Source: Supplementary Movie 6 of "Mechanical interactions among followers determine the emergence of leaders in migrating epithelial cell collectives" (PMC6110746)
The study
The authors grow confluent epithelial sheets inside a confinement, lift the confinement off so that the sheet can migrate into free space, and ask how leader cells (margin cells with a large lamellipodium that guide the cells behind them) arise. They test what forces at the margin and deeper in the sheet have to do with it.

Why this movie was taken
It is part of the stress mapping of migrating sheets. The cells are most likely untreated MDCK II (dog kidney; the caption does not name them) on a soft, fibronectin-coated polyacrylamide gel of about 11 kPa with fluorescent beads. Traction is calculated from bead displacement, and stress within the sheet from traction. Single panel: a transparent stress map over phase contrast. Colour runs from yellow (0 Pa) to purple (50 Pa). The short dark lines are not explained. The printed clock runs from 00:00 to 09.30, probably hours and minutes. No scale bar in the frames shown.

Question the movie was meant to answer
How is stress distributed within the sheet, how does it change over time, and how does it relate to what the cells at the edge do?

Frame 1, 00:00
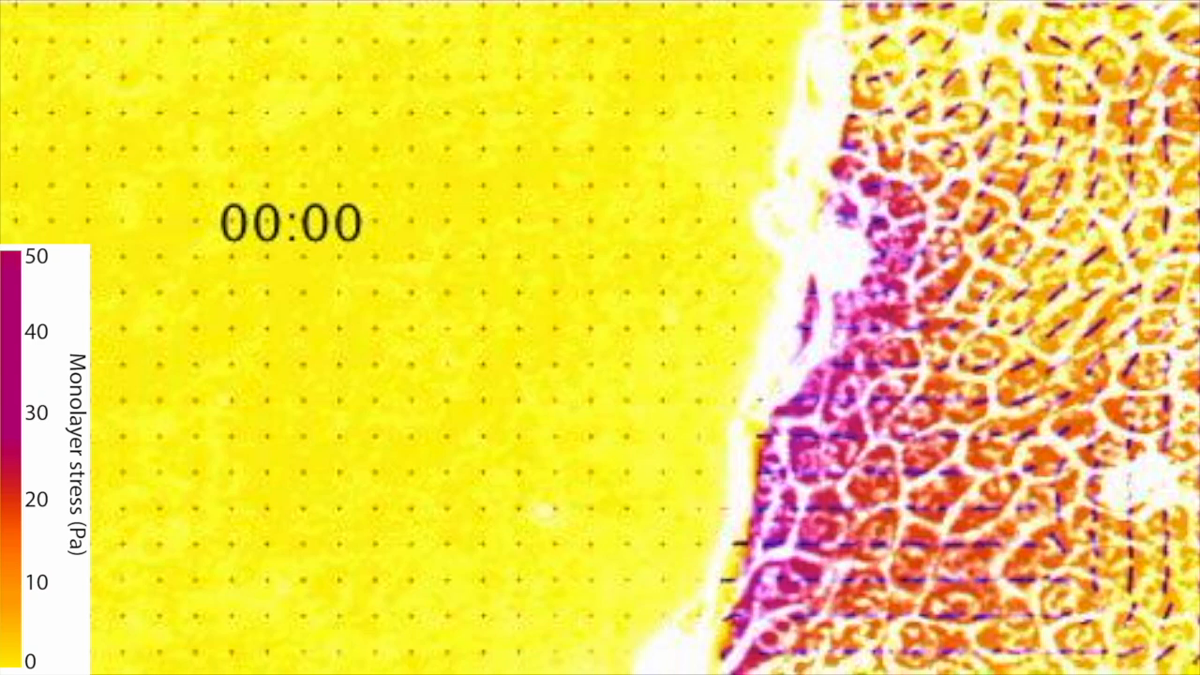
The epithelial sheet works as a connected mechanical layer: each cell contracts through actomyosin, grips the fibronectin-coated gel through integrin adhesions, and is held to its neighbours by E-cadherin junctions anchored to actin. From other work on epithelia, forces that the gel does not balance locally pass through these junctions and build up as stress within the sheet, and cells at a free edge can extend Rac-driven lamellipodia and pull on those behind. The experiment asks whether leaders arise from their own activity at the margin, from forces among the followers, or from both.

At clock zero the sheet is still compact, with cobblestone-like cells ending at a fairly smooth margin and no large lamellipodium reaching onto the bare gel. Yet it is already unevenly loaded. Stress reaches at least about 27 Pa in the first few cell rows along the middle and lower margin, falls to about 10–20 Pa deeper in, and is only about 5 Pa behind the upper margin. The scale looks the same from about 27 to 50 Pa, so true peaks cannot be read. If the short lines mark principal stress axes, tension behind the lower margin runs mostly perpendicular to the edge, whereas elsewhere the axes vary. So stress differs between stretches of margin before any leader is visible, though stress maps are least reliable near the borders of the field (PMC3585344). Bright, rounded cells at the edge are probably loosely attached or dying.

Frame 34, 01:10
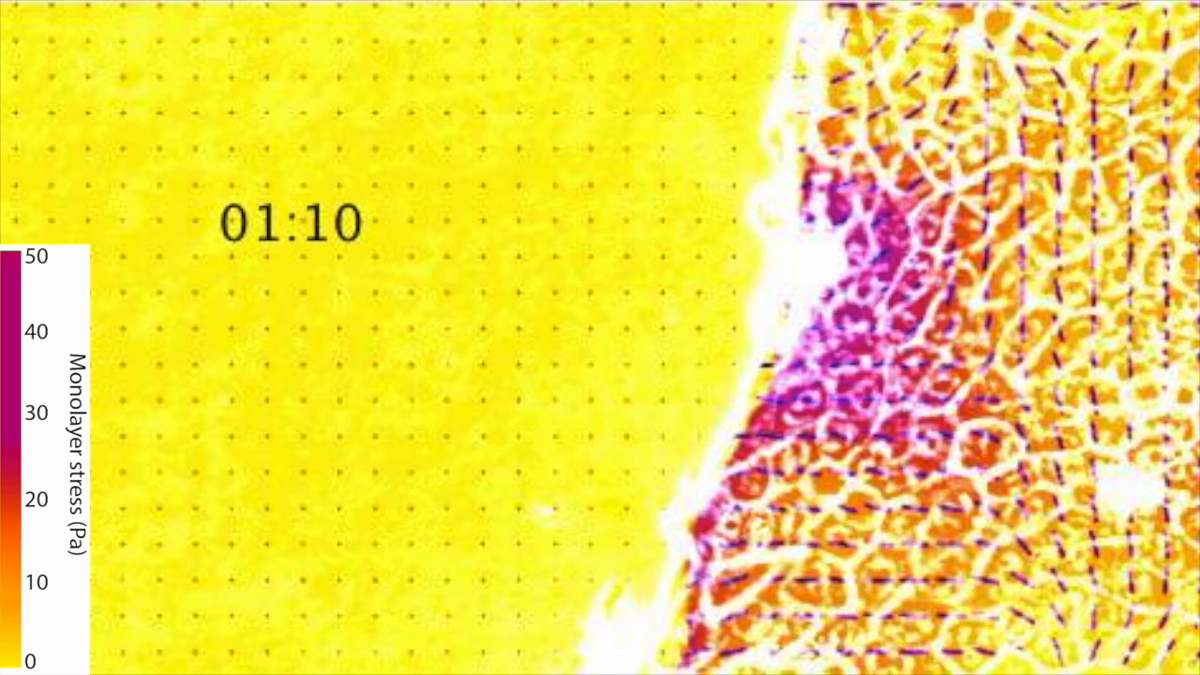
The sheet is redistributing its load rather than simply building it up. The high-stress band along the margin has gathered into one patch behind the middle edge, where at least about 27 Pa extends several cell rows inward. Behind the lower margin, stress falls to about 10–20 Pa, mostly from 00:30 onward, leaving only a thin loaded strip at the edge. Yet that lower edge advances farthest onto the gel, more than twice as far as the middle edge, and becomes more uneven, so high stress does not mark the fastest-moving margin at this moment.

The lower margin cells seem to be taking over their own pull. In the paper's traction map of this same field (Supplementary Movie 4), strong traction on the gel appears under them from about 00:50, just as sheet stress behind them falls, while traction beneath the patch is mostly weak. The patch spans many cells, so followers there probably share load through junctions more than they pass it to the gel. If the lines are principal axes, tension stays perpendicular to the lower edge but runs largely parallel to it deeper in. No leader is unmistakable yet, so whether the patch precedes one remains open.

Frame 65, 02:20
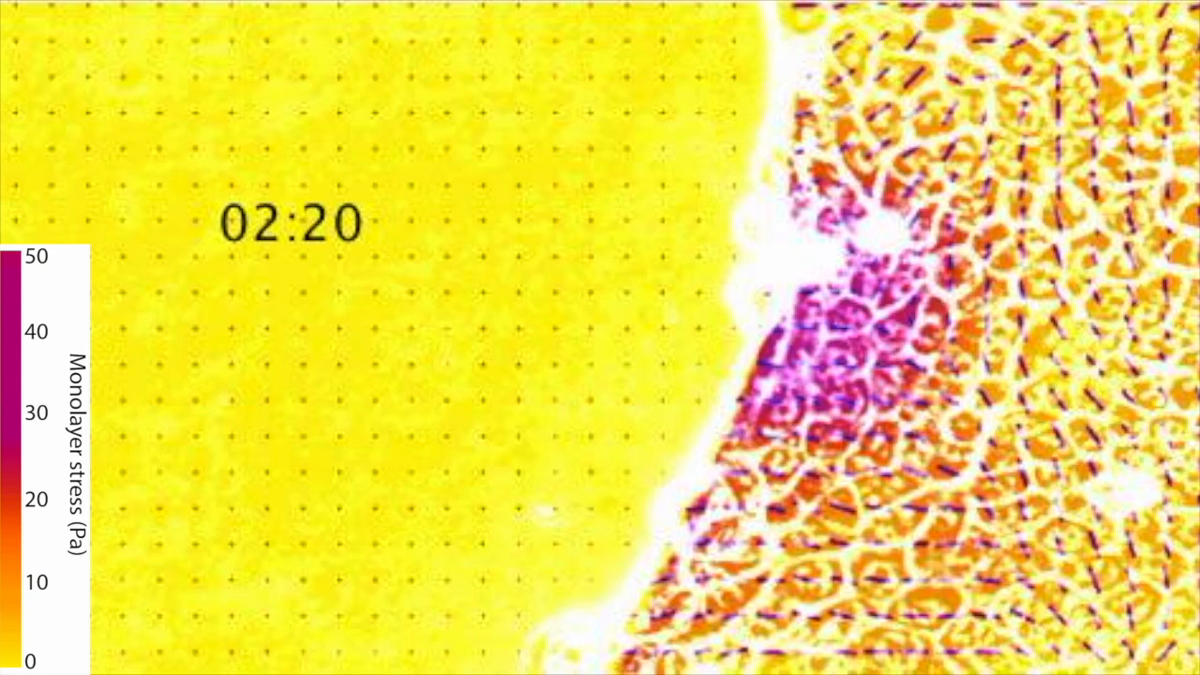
The sheet now holds its highest tension in a smaller group of followers. The patch, at least about 27 Pa, has lasted for more than an hour behind the middle edge, so it is not a brief contractile pulse. It has shrunk from above, however, and the thin loaded strip along the lower margin has mostly faded to about 10–20 Pa. In the traction map of the same field, cells beneath the patch pull only weakly on the gel while cells around it pull harder, so the patch is probably tension held across intact junctions between cells that grip the gel on either side.

In the upper part of the patch, a bright rounded body appears a few rows behind the edge at about 01:50 and persists as stress there declines. It could be a mitotic or extruding cell, either of which might alter local load transmission, but its brightness hides the map beneath it and the timing does not prove cause.

The margin creeps forward along its length, with no clear lead beside the patch and no distinct large lamellipodium. Margin cells at the patch's lower flank nevertheless keep gripping the gel strongly, so both loaded followers and pulling margin cells exist before any leader is visible. If the lines are principal axes, tension in the remaining patch points largely toward the edge.

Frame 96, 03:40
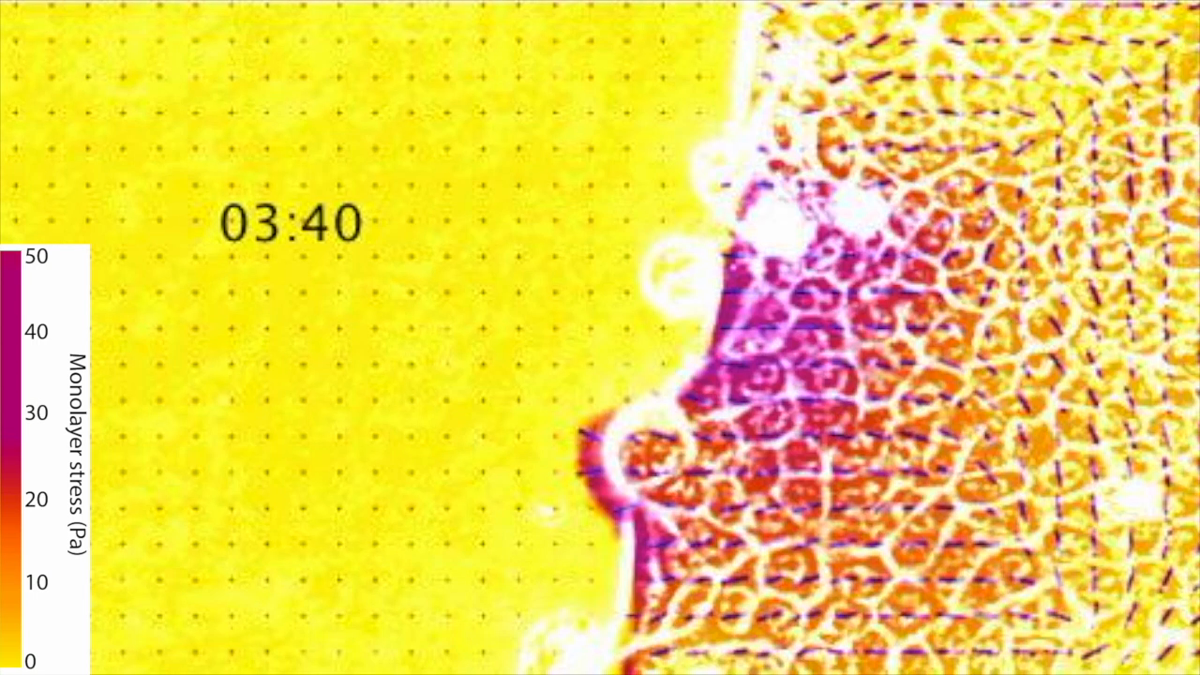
A margin cell is now becoming a likely leader. Its rounded, bright-rimmed body bulges from the edge at the lower flank of the stress patch by 03:30, and by 03:40 a broad, thin lamella reaches onto the bare gel ahead of it, probably driven by Rac and Arp2/3 actin assembly. The followers' tension came first: the patch has existed since about 01:10, and from 02:20 to 03:00 it regrows by about a third, still holding at least about 27 Pa. Stress also rises along the edge in this corner from about 02:40.

Behind the future leader, stress climbs from roughly 15–20 Pa at 02:20 to about 25 Pa by 03:20, before the lamella is visible, and is back near 20 Pa at 03:40. The lines there run mostly perpendicular to the edge, consistent with load passing through junctions between followers and margin.

This order fits follower pulling as a trigger, but it does not isolate it. The traction map of the same field shows margin cells at this very corner pulling strongly on the gel since about 01:00, so their own traction also preceded the lamella and could have raised the local stress. The leader also lies beside the patch's peak, not in front of it. High values within the lamella itself are sensitive to how the map's boundary is drawn.

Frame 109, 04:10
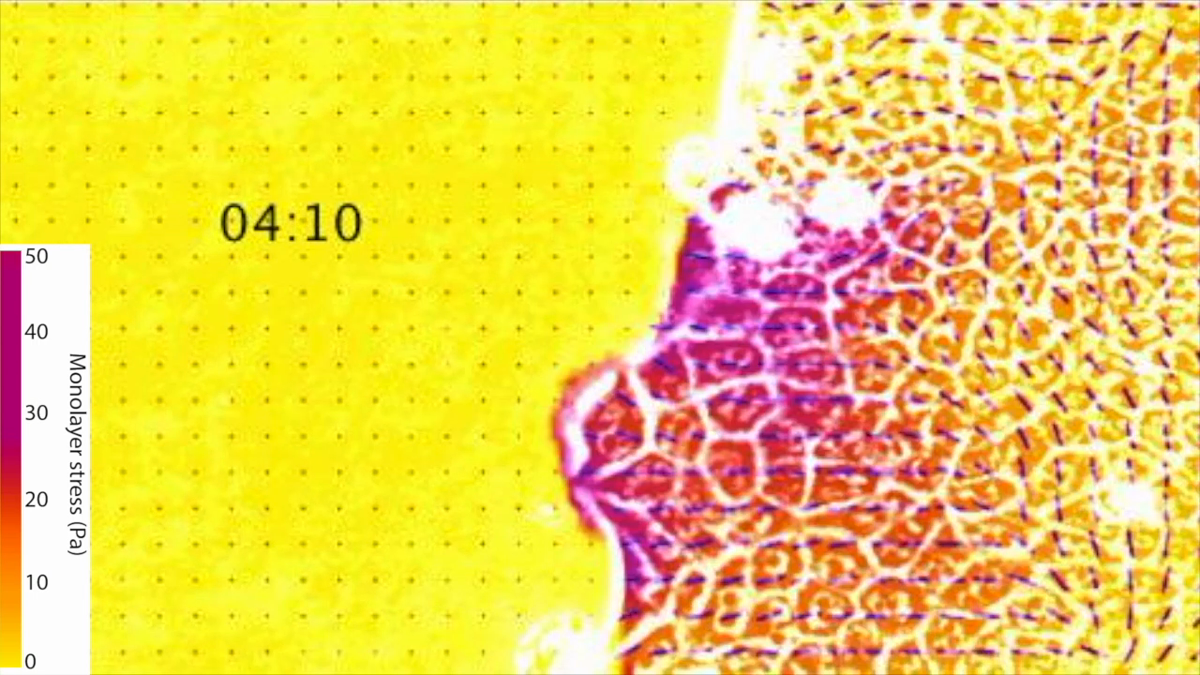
The bulge is becoming a small multicellular outgrowth rather than one cell crawling alone. Its front moves slightly farther onto the gel and broadens toward the stress patch, while the margin in front of the patch also advances. Several edge cells now narrow toward a common point at the front, suggesting that junctions keep them coupled as they are drawn forward. The thin lamella remains but has not grown, so a single stable leader is not yet secure.

The front cell itself changes shape: its nearly circular bright outline at 03:40 opens at the rear by 03:50, while the front rim stays as a bright bar, so a rounded cell is probably flattening into the edge. The round body that appears over bare gel at 03:50 is most likely the loose cell seen beside the upper margin at 03:40.

Stress behind the bulge jumps to about 25 Pa or more across many cells at 03:50, then falls to roughly 20–22 Pa by 04:10. One time point cannot distinguish a contractile pulse from measurement fluctuation, but lines still perpendicular to the edge, with strong traction under the front cell in the traction map of this field, fit followers and front pulling against each other. The peak stays in the neighbouring patch.

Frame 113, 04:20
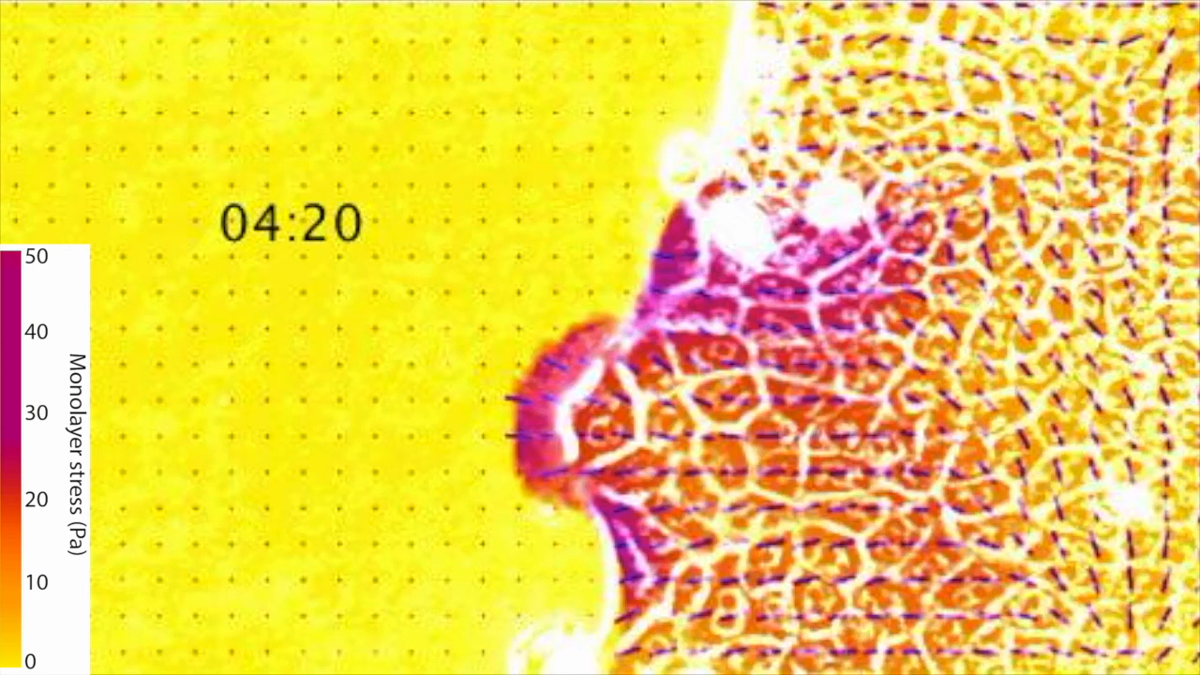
One margin cell now stands out as the leader. Within ten minutes, the front cell of the bulge spreads a broad, fan-shaped lamellipodium across almost its whole free side, reaching close to a cell width onto the gel. Its body barely moves, so this is mainly protrusion, probably Rac-driven Arp2/3 actin assembly anchored by new integrin adhesions, with the body yet to follow. This strengthens the case for a single leader that was uncertain at 04:10, although its junctions to followers still look continuous.

Stress in the first few rows directly behind it drops from about 20–22 to 13–19 Pa, while the neighbouring patch retreats toward its upper part, still at 27 Pa or more. The high follower stress thus preceded the large lamellipodium and eased as it spread. That fits release of a pulling load, but relaxed actomyosin or a shift of load onto the gel would look similar; the traction map of this field shows strong pull under the leader and spreading to the cells just behind it, which favours the last. The margin beside the patch also advances slightly. Stress within the lamellipodium is only about 20–26 Pa here and is boundary-sensitive.

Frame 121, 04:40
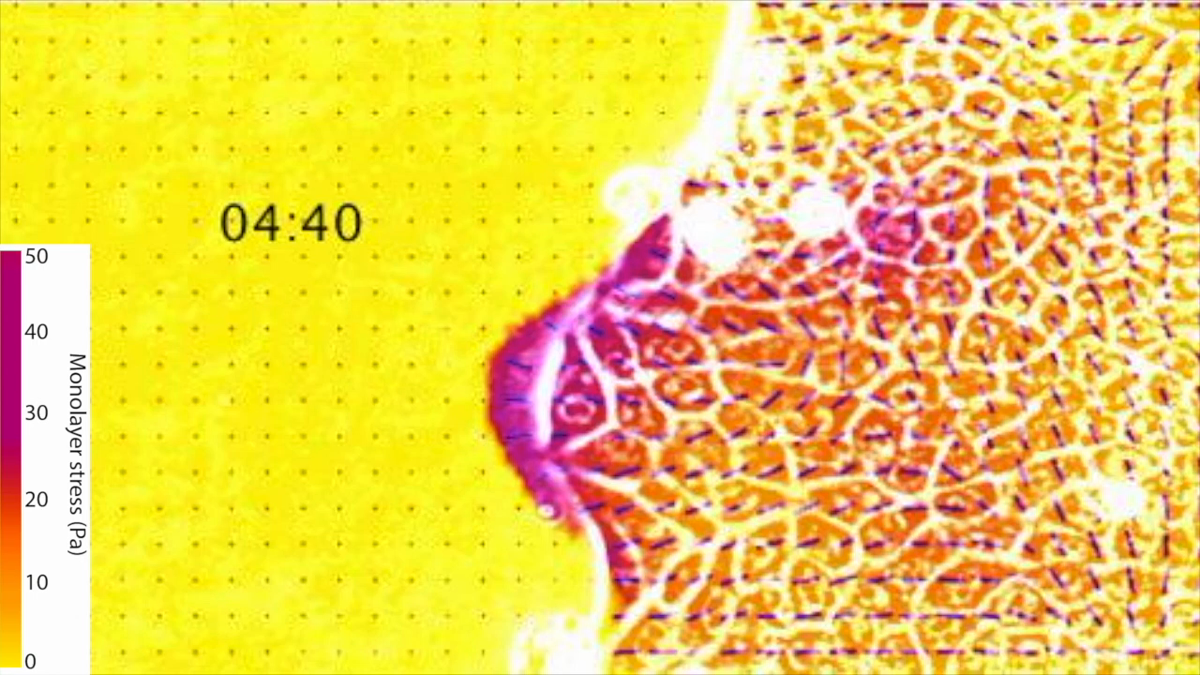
The leader's body now follows its protrusion, and the load is shifting from the followers to the front. The lamellipodium pushes farther onto the gel by 04:30, with the cell body advancing behind it. By 04:40 the body has moved more quickly and the thin sheet spreads along both flanks; the tip shows no further gain, but the mapped outline moves in coarse steps of about a fifth of a cell width, so this need not be a true stall. Actomyosin is probably hauling the body onto new adhesions: the traction map of this field shows strong rearward pull on the gel under the leader and the first rows behind it. Neighbouring cells taper toward the leader, so their junctions appear to hold.

The long-lived follower patch breaks up by 04:40, leaving about 25 Pa several rows back, while much of the tissue behind the leader falls to about 10–15 Pa. Stress rises to the top of the readable scale, about 27 Pa, in the lamellipodium and from about 20 to 26 Pa in the leader's body and adjacent cells. The body's rise makes a pure boundary artefact less likely. If the lines are principal axes, follower tension also loses its alignment toward the edge. This fits followers loading the margin first and the leader bearing more tension afterward, though follower relaxation could be independent.

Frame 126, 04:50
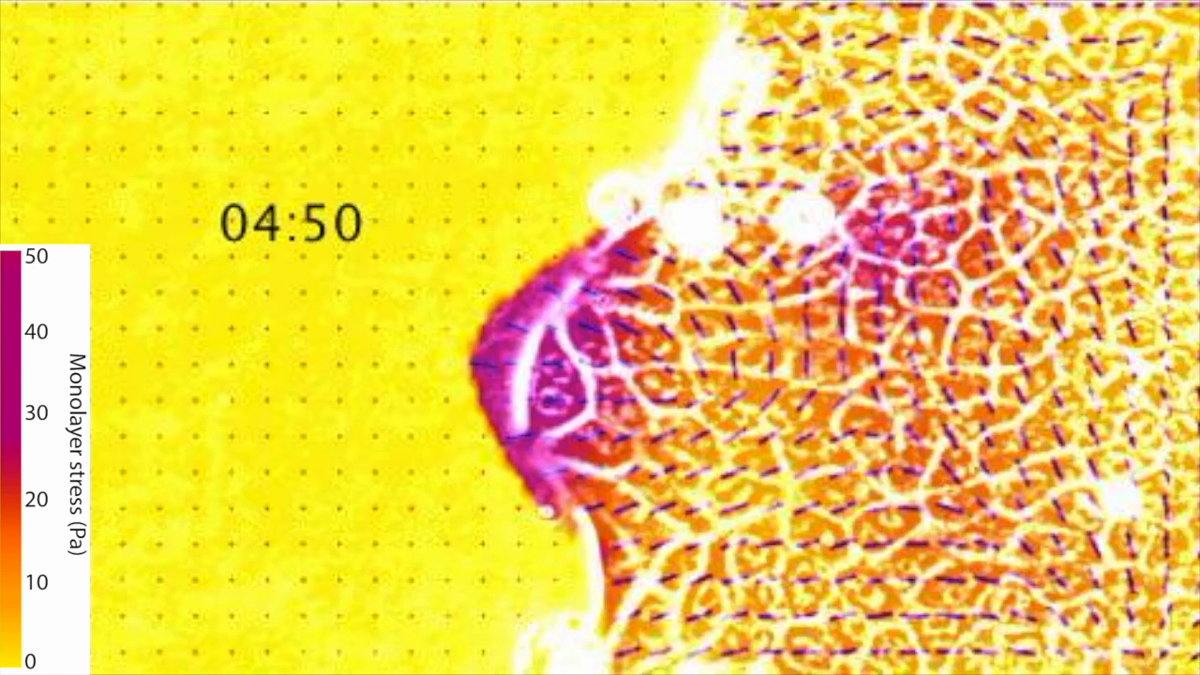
The leader now hauls its body forward as its front advances, and the tension it bears stays mostly in itself and its nearest neighbours. Its body covers almost half a cell width in ten minutes, the largest step so far, while the tip moves out and the lamellipodium widens along the upper flank, probably through continued Arp2/3 protrusion with actomyosin contracting against newer adhesions.

Stress in the leader's body reaches the top of the readable scale, about 27 Pa, yet drops to about 12 Pa three cells back and 5–10 Pa beyond. It is tempting to read this as the leader's load passing to the gel within a few cells. The traction map of the same field supports strong grip there, but it shows those followers pulling the gel rearward in the same direction as the leader, so along one axis the pulls should add rather than cancel. The cells behind are therefore probably crawling themselves, and the steep fall may also reflect sideways balance or the map's assumptions. If the lines are principal axes, tension points outward in the leader but runs across the advance direction in several followers. A deeper remnant near 25 Pa persists, so follower tension has shrunk rather than vanished.

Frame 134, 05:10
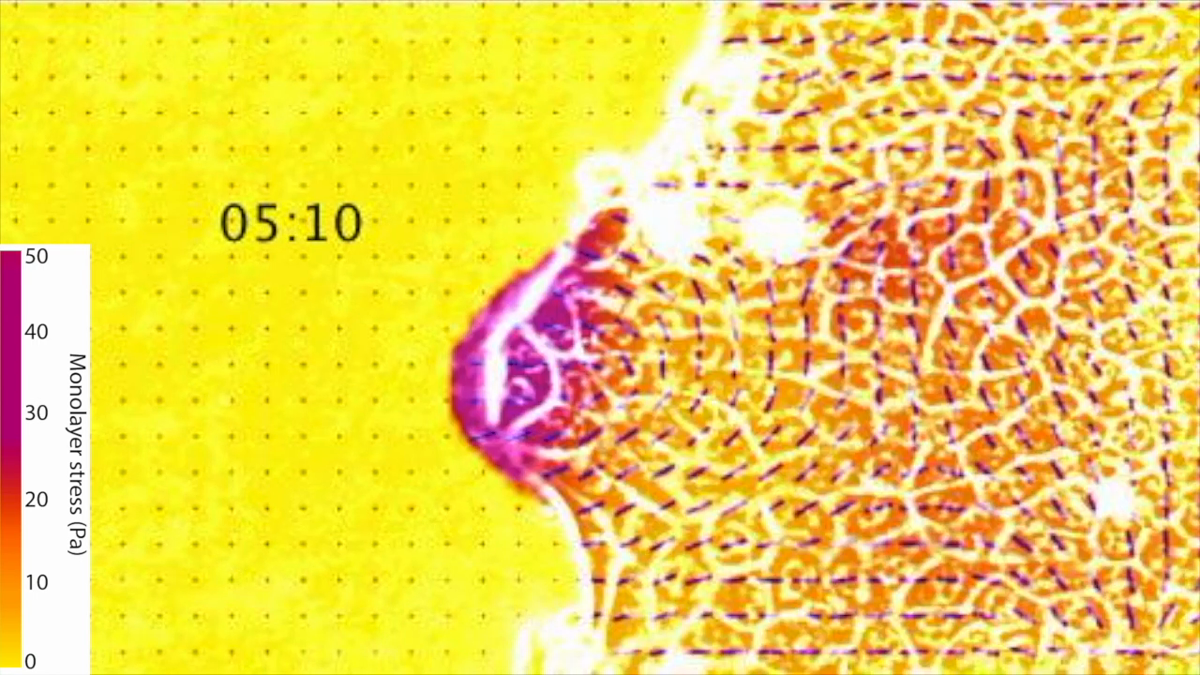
The leader's body is catching up with its lamellipodium while the followers' remaining tension dissipates. The body advances in both ten-minute steps and the thin sheet ahead of it becomes shorter, especially on its upper flank. Actomyosin contraction is probably drawing the body toward front adhesions somewhat faster than Arp2/3 assembly extends the edge.

The leader and its nearest neighbours stay at the top of the readable scale, about 27 Pa or more, but stress falls below about 10 Pa from four rows back and the deep patch to under 20 Pa. The collapse of the old patch completes the shift of high stress from followers to leader, and lines behind still cross the advance direction.

Rounded cells on the upper flank move forward too, probably carried by the sheet, so nearby followers seem to advance despite lower tension. They appear to crawl on their own adhesions rather than being towed: the traction map of this field shows strong rearward pull on the gel under several rows behind the leader at 05:10. Low stress here therefore does not mean inactive cells.

